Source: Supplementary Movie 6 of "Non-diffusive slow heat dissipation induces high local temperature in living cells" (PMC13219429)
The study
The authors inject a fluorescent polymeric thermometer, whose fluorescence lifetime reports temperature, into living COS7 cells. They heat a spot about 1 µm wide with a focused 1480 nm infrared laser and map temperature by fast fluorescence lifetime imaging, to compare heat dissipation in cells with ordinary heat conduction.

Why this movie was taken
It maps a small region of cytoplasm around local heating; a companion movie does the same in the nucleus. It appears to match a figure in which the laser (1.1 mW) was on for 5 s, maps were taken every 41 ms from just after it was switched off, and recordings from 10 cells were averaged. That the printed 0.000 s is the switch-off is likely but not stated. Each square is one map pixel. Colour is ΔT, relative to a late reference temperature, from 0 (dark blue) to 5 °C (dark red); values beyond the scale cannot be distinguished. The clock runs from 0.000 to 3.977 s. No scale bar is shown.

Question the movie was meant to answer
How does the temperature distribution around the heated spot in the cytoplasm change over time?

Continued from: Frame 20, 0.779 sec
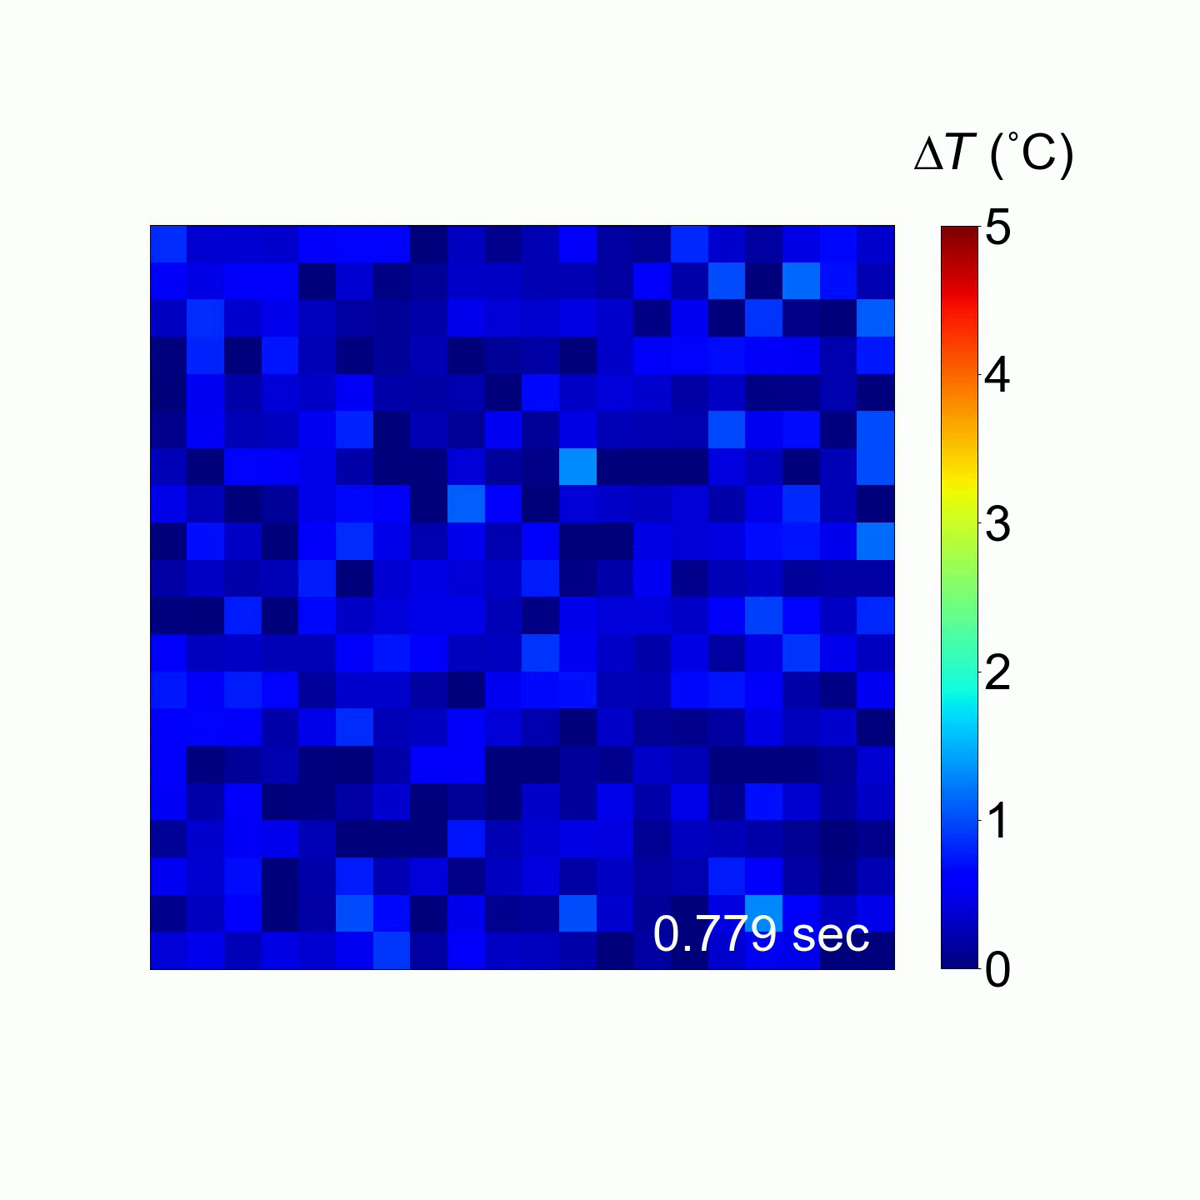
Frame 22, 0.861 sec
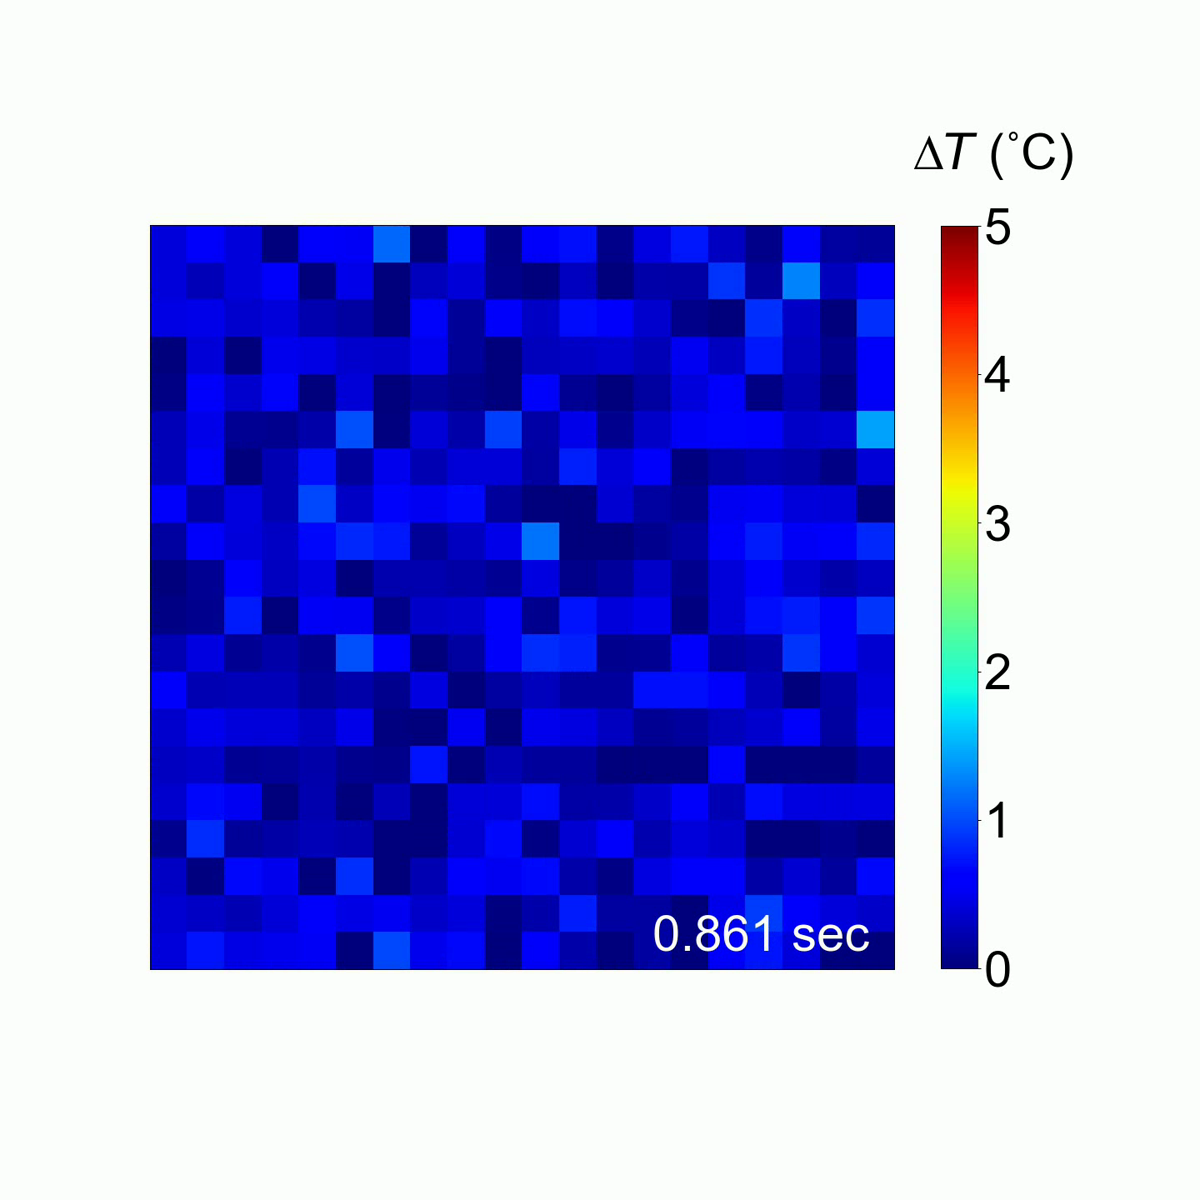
The cytoplasm shows no resolvable cooling over these 82 ms: its typical reading stays near 0.3 °C. At the slow rate of the preceding interval it would lose only about 0.02 °C, far below the pixel scatter, so this flat stretch fits continued slow draining and does not show that cooling has stopped.

The heated spot leaves no persistent local trace. The warm pixels seen near the middle of the map at 0.779 s are gone one map later, and a different one, about 1.2 °C, appears at 0.861 s. Heat held by a cytoplasmic structure, or a patch of slowly recovering thermometer, should stay in place and decline, so this flicker is most likely measurement noise. A few pixels toward the map's edge do recur, which suits fixed offsets from the shared reference better than retained heat. The small widespread residue still cannot distinguish a warmed surrounding from slow polymer rehydration.

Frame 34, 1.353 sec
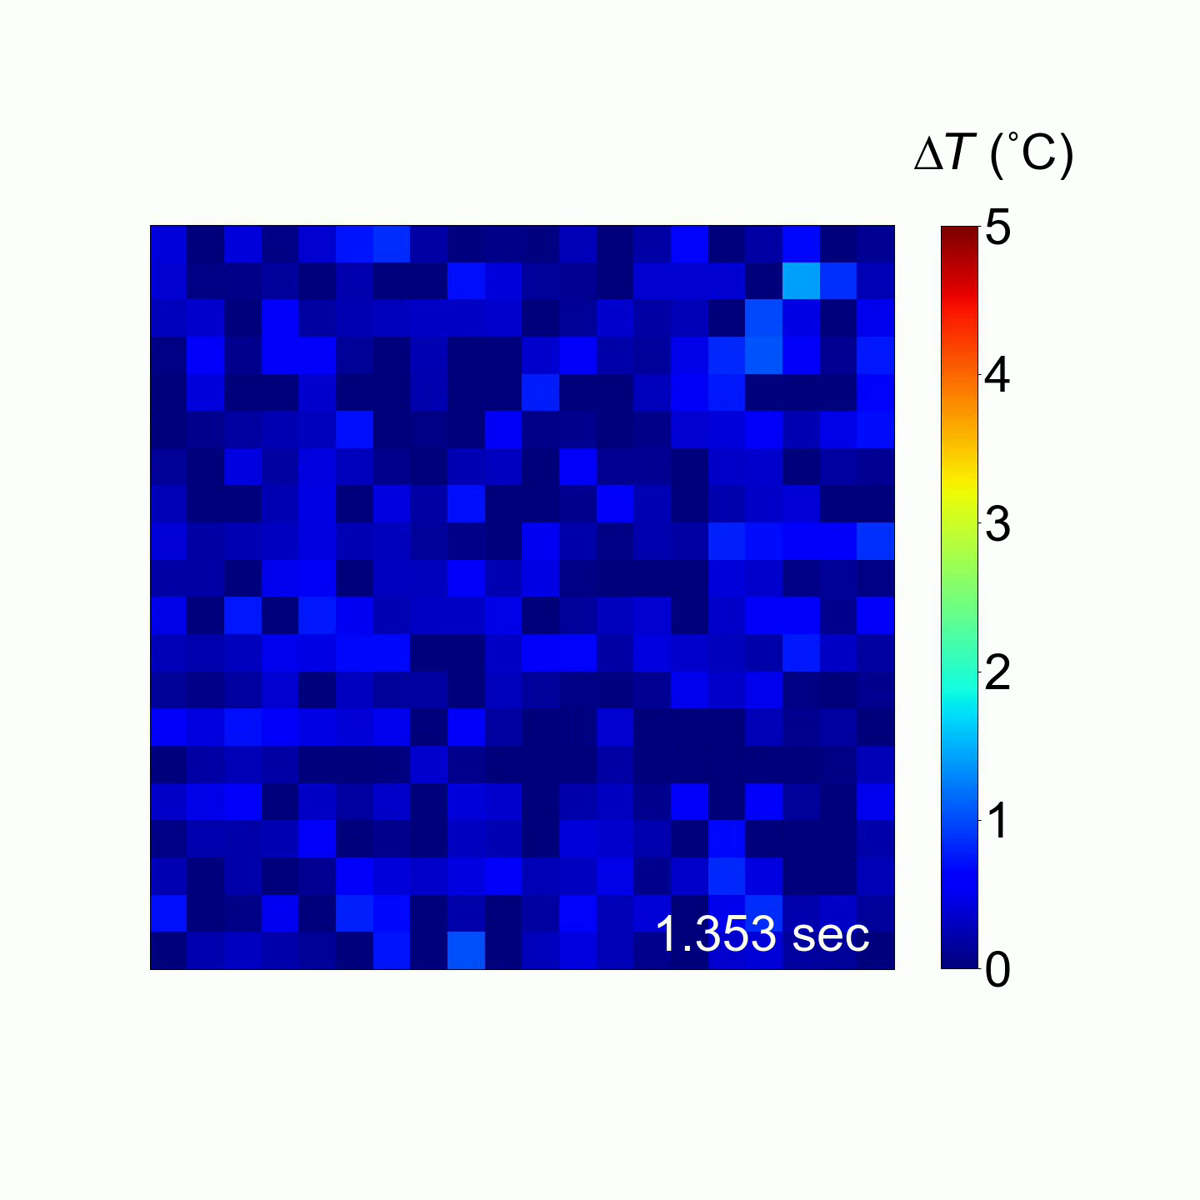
The cytoplasm continues to lose its small residual warmth, with its typical reading easing from about 0.3 to roughly 0.2 °C over 492 ms as more pixels reach the bottom of the scale. The change is within the pixel scatter, but it continues the earlier trend. Halving from 2 °C took less than 0.1 s, whereas halving from 0.4 °C has taken nearly 1 s. This progressive slowing suits conduction from a warmed cell, medium and glass into ever larger, cooler surroundings. A single-rate rehydration of the thermometer polymer could not produce the whole curve, though a mixture of recovery rates could contribute.

No local heat store reappears at the heated spot; warm pixels there come and go. By contrast, a few pixels near one corner, far from the core, recur at about 1–1.4 °C without declining as the background cools. Retained heat should fade, so fixed offsets from the shared reference are more likely.

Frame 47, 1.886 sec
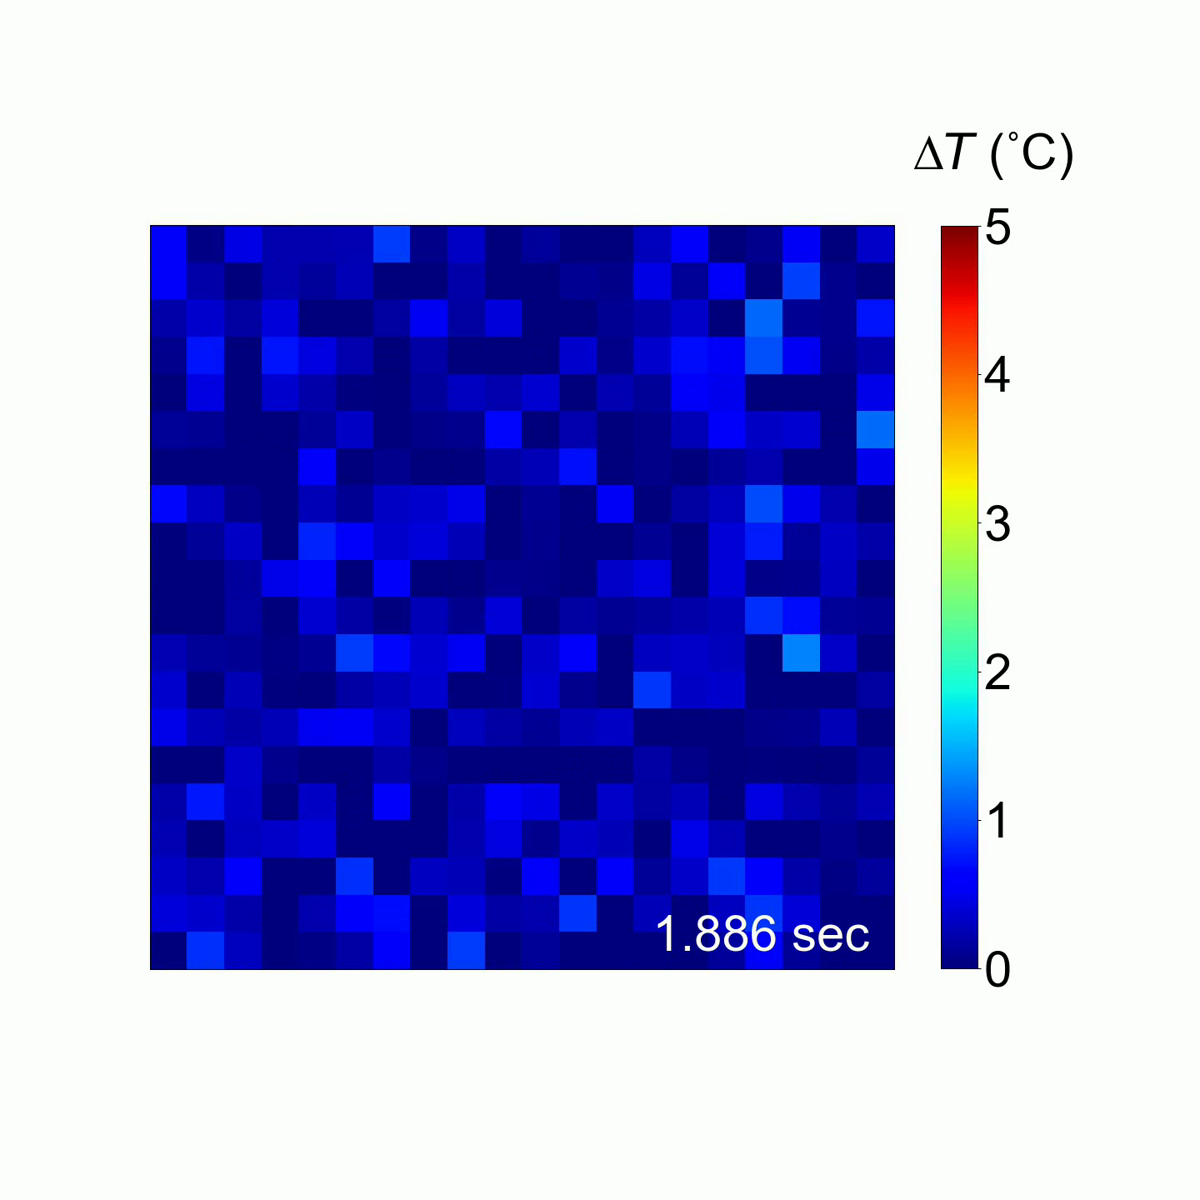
The cytoplasm is almost indistinguishable from its late reference temperature but still loses a little warmth. Its typical reading eases from just above 0.2 °C to about 0.15 °C over these 533 ms. This is far smaller than the scatter between pixels and shows only when the whole map is averaged over several recordings. Most pixels still sit just above the bottom of the scale, so a trace of warmth is probably draining into the cell's surroundings. Because zero is a late reading from the same kind of recording, reaching it would not prove that the cell has returned to its temperature before heating.

The heated spot shows no clear lasting excess: warm pixels around the middle of the map flicker or shift between maps. Those that recur, at about 1–1.3 °C, lie mostly along one side, keep the same places and do not fade together, so fixed reference offsets with noise on top are the likely cause. Neither local heat storage nor slow polymer recovery is needed to explain this interval.

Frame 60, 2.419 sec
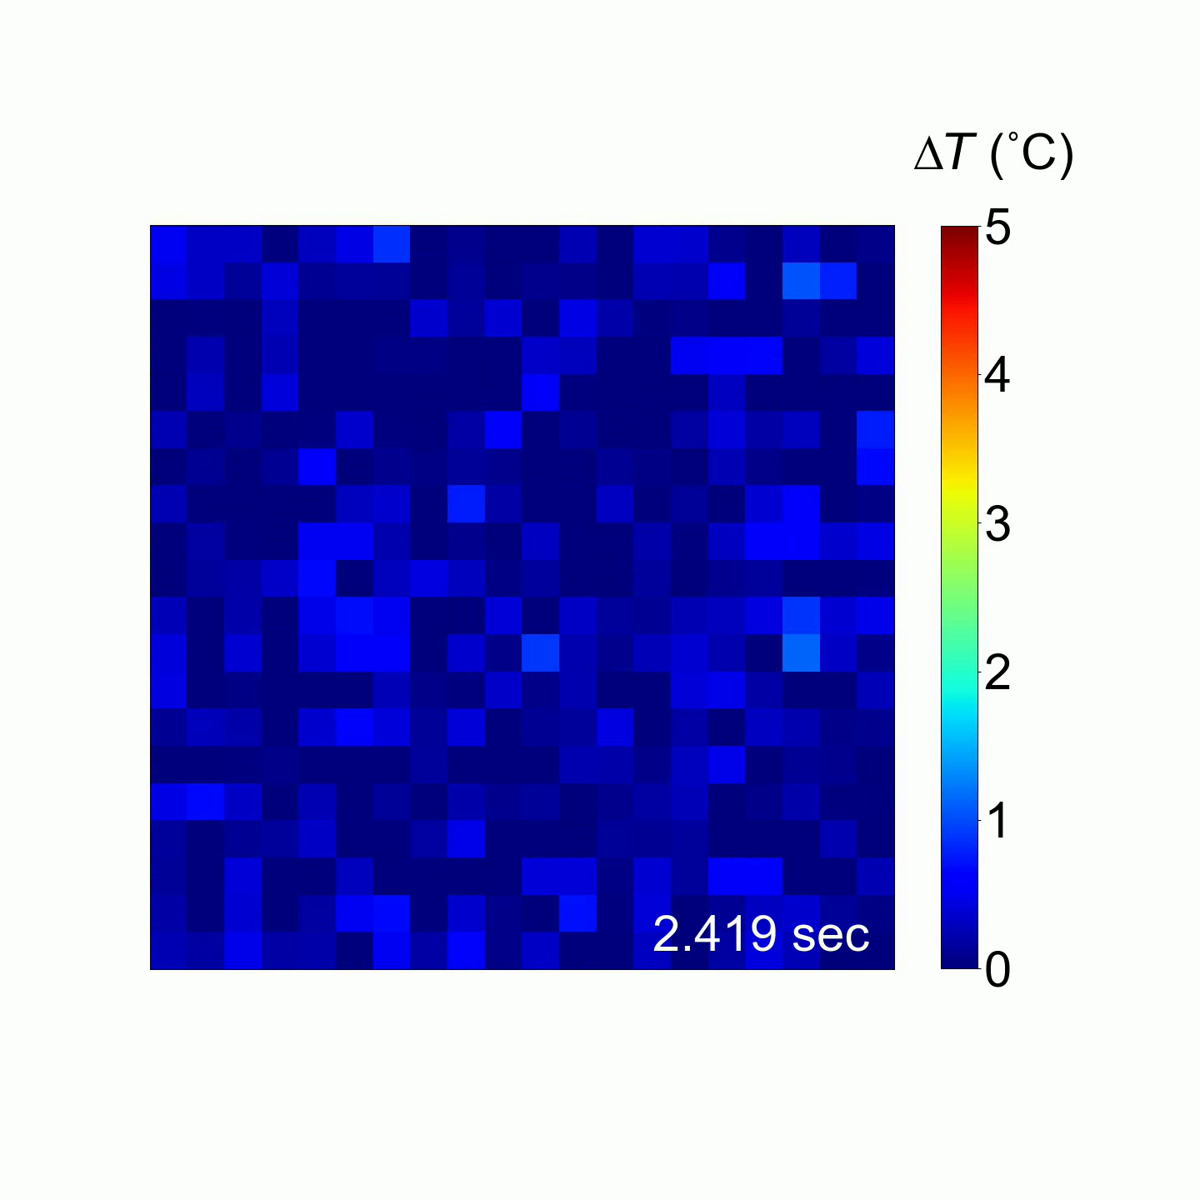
The cytoplasm gives up a little more warmth. Its typical reading eases from about 0.15 °C to roughly 0.1 °C over 533 ms, as more pixels reach the bottom of the scale. The change is well within the flicker of single pixels but clear in the average of the whole map. If the cytoplasm were exactly at its late reference temperature, symmetric noise would put about half the pixels at or below zero, and the map, now at about 40%, is close to that condition. The remaining warmth is probably the last of the heat draining from the cell, medium and glass, although a slow drift of the thermometer reading would look the same.

The heated spot still shows no steady excess. The brighter pixels near the middle, about 0.9 °C, do not persist from map to map. A loose group beside them at 0.4–0.7 °C comes and goes without a consistent decline, unlike a cooling structure or a slowly recovering thermometer. Two pixels along one side still recur at about 1–1.1 °C, most likely fixed reference offsets.

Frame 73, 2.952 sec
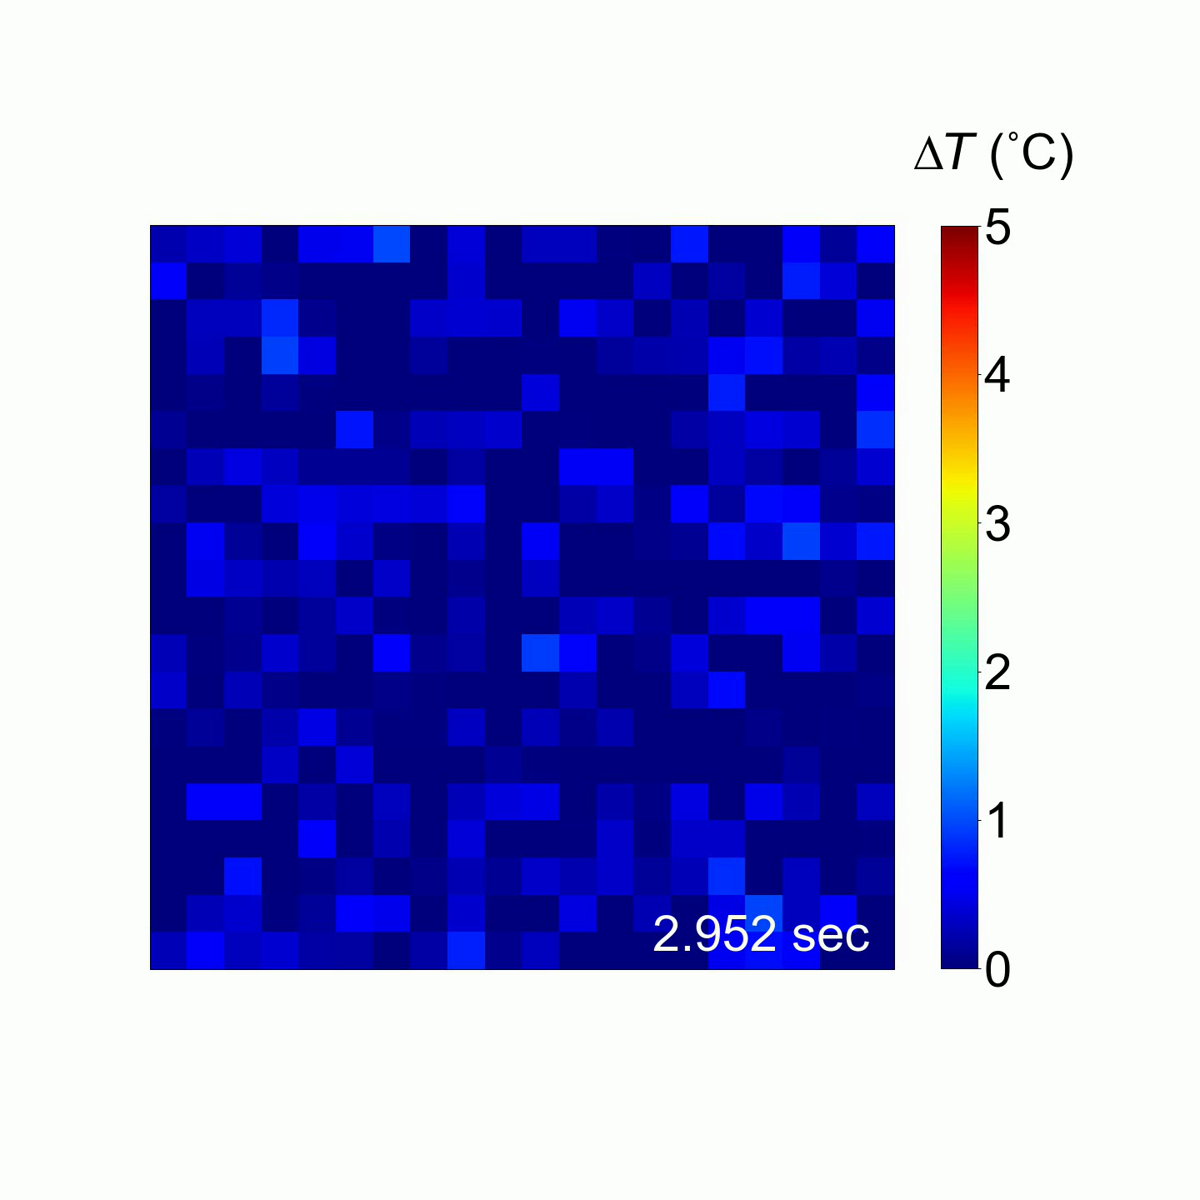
The cytoplasm creeps a few hundredths of a degree closer to its late reference over these 533 ms, a loss visible only in the average of the whole map. Its typical reading is now about 0.05 °C, with close to half the pixels at or near the bottom of the scale, as expected when the true temperature is almost at the reference. The last heat leaving the cell, medium and glass would explain this, but so small a change could also be slow drift of the thermometer reading. In any single place the loss is hidden by scatter of a few tenths of a degree.

The heated spot still holds no measurable store. One pixel near the middle reads about 0.9 °C at both ends of the interval but falls to 0.5 °C or less in much of the time between. With the laser off, neither a cooling structure nor a rehydrating polymer should warm again, and metabolic heat is expected to be far too small, so this is most likely noise on a small reference offset. Warmer pixels still favour one side and recur in the same places while flickering, as fixed offsets with ordinary noise would.

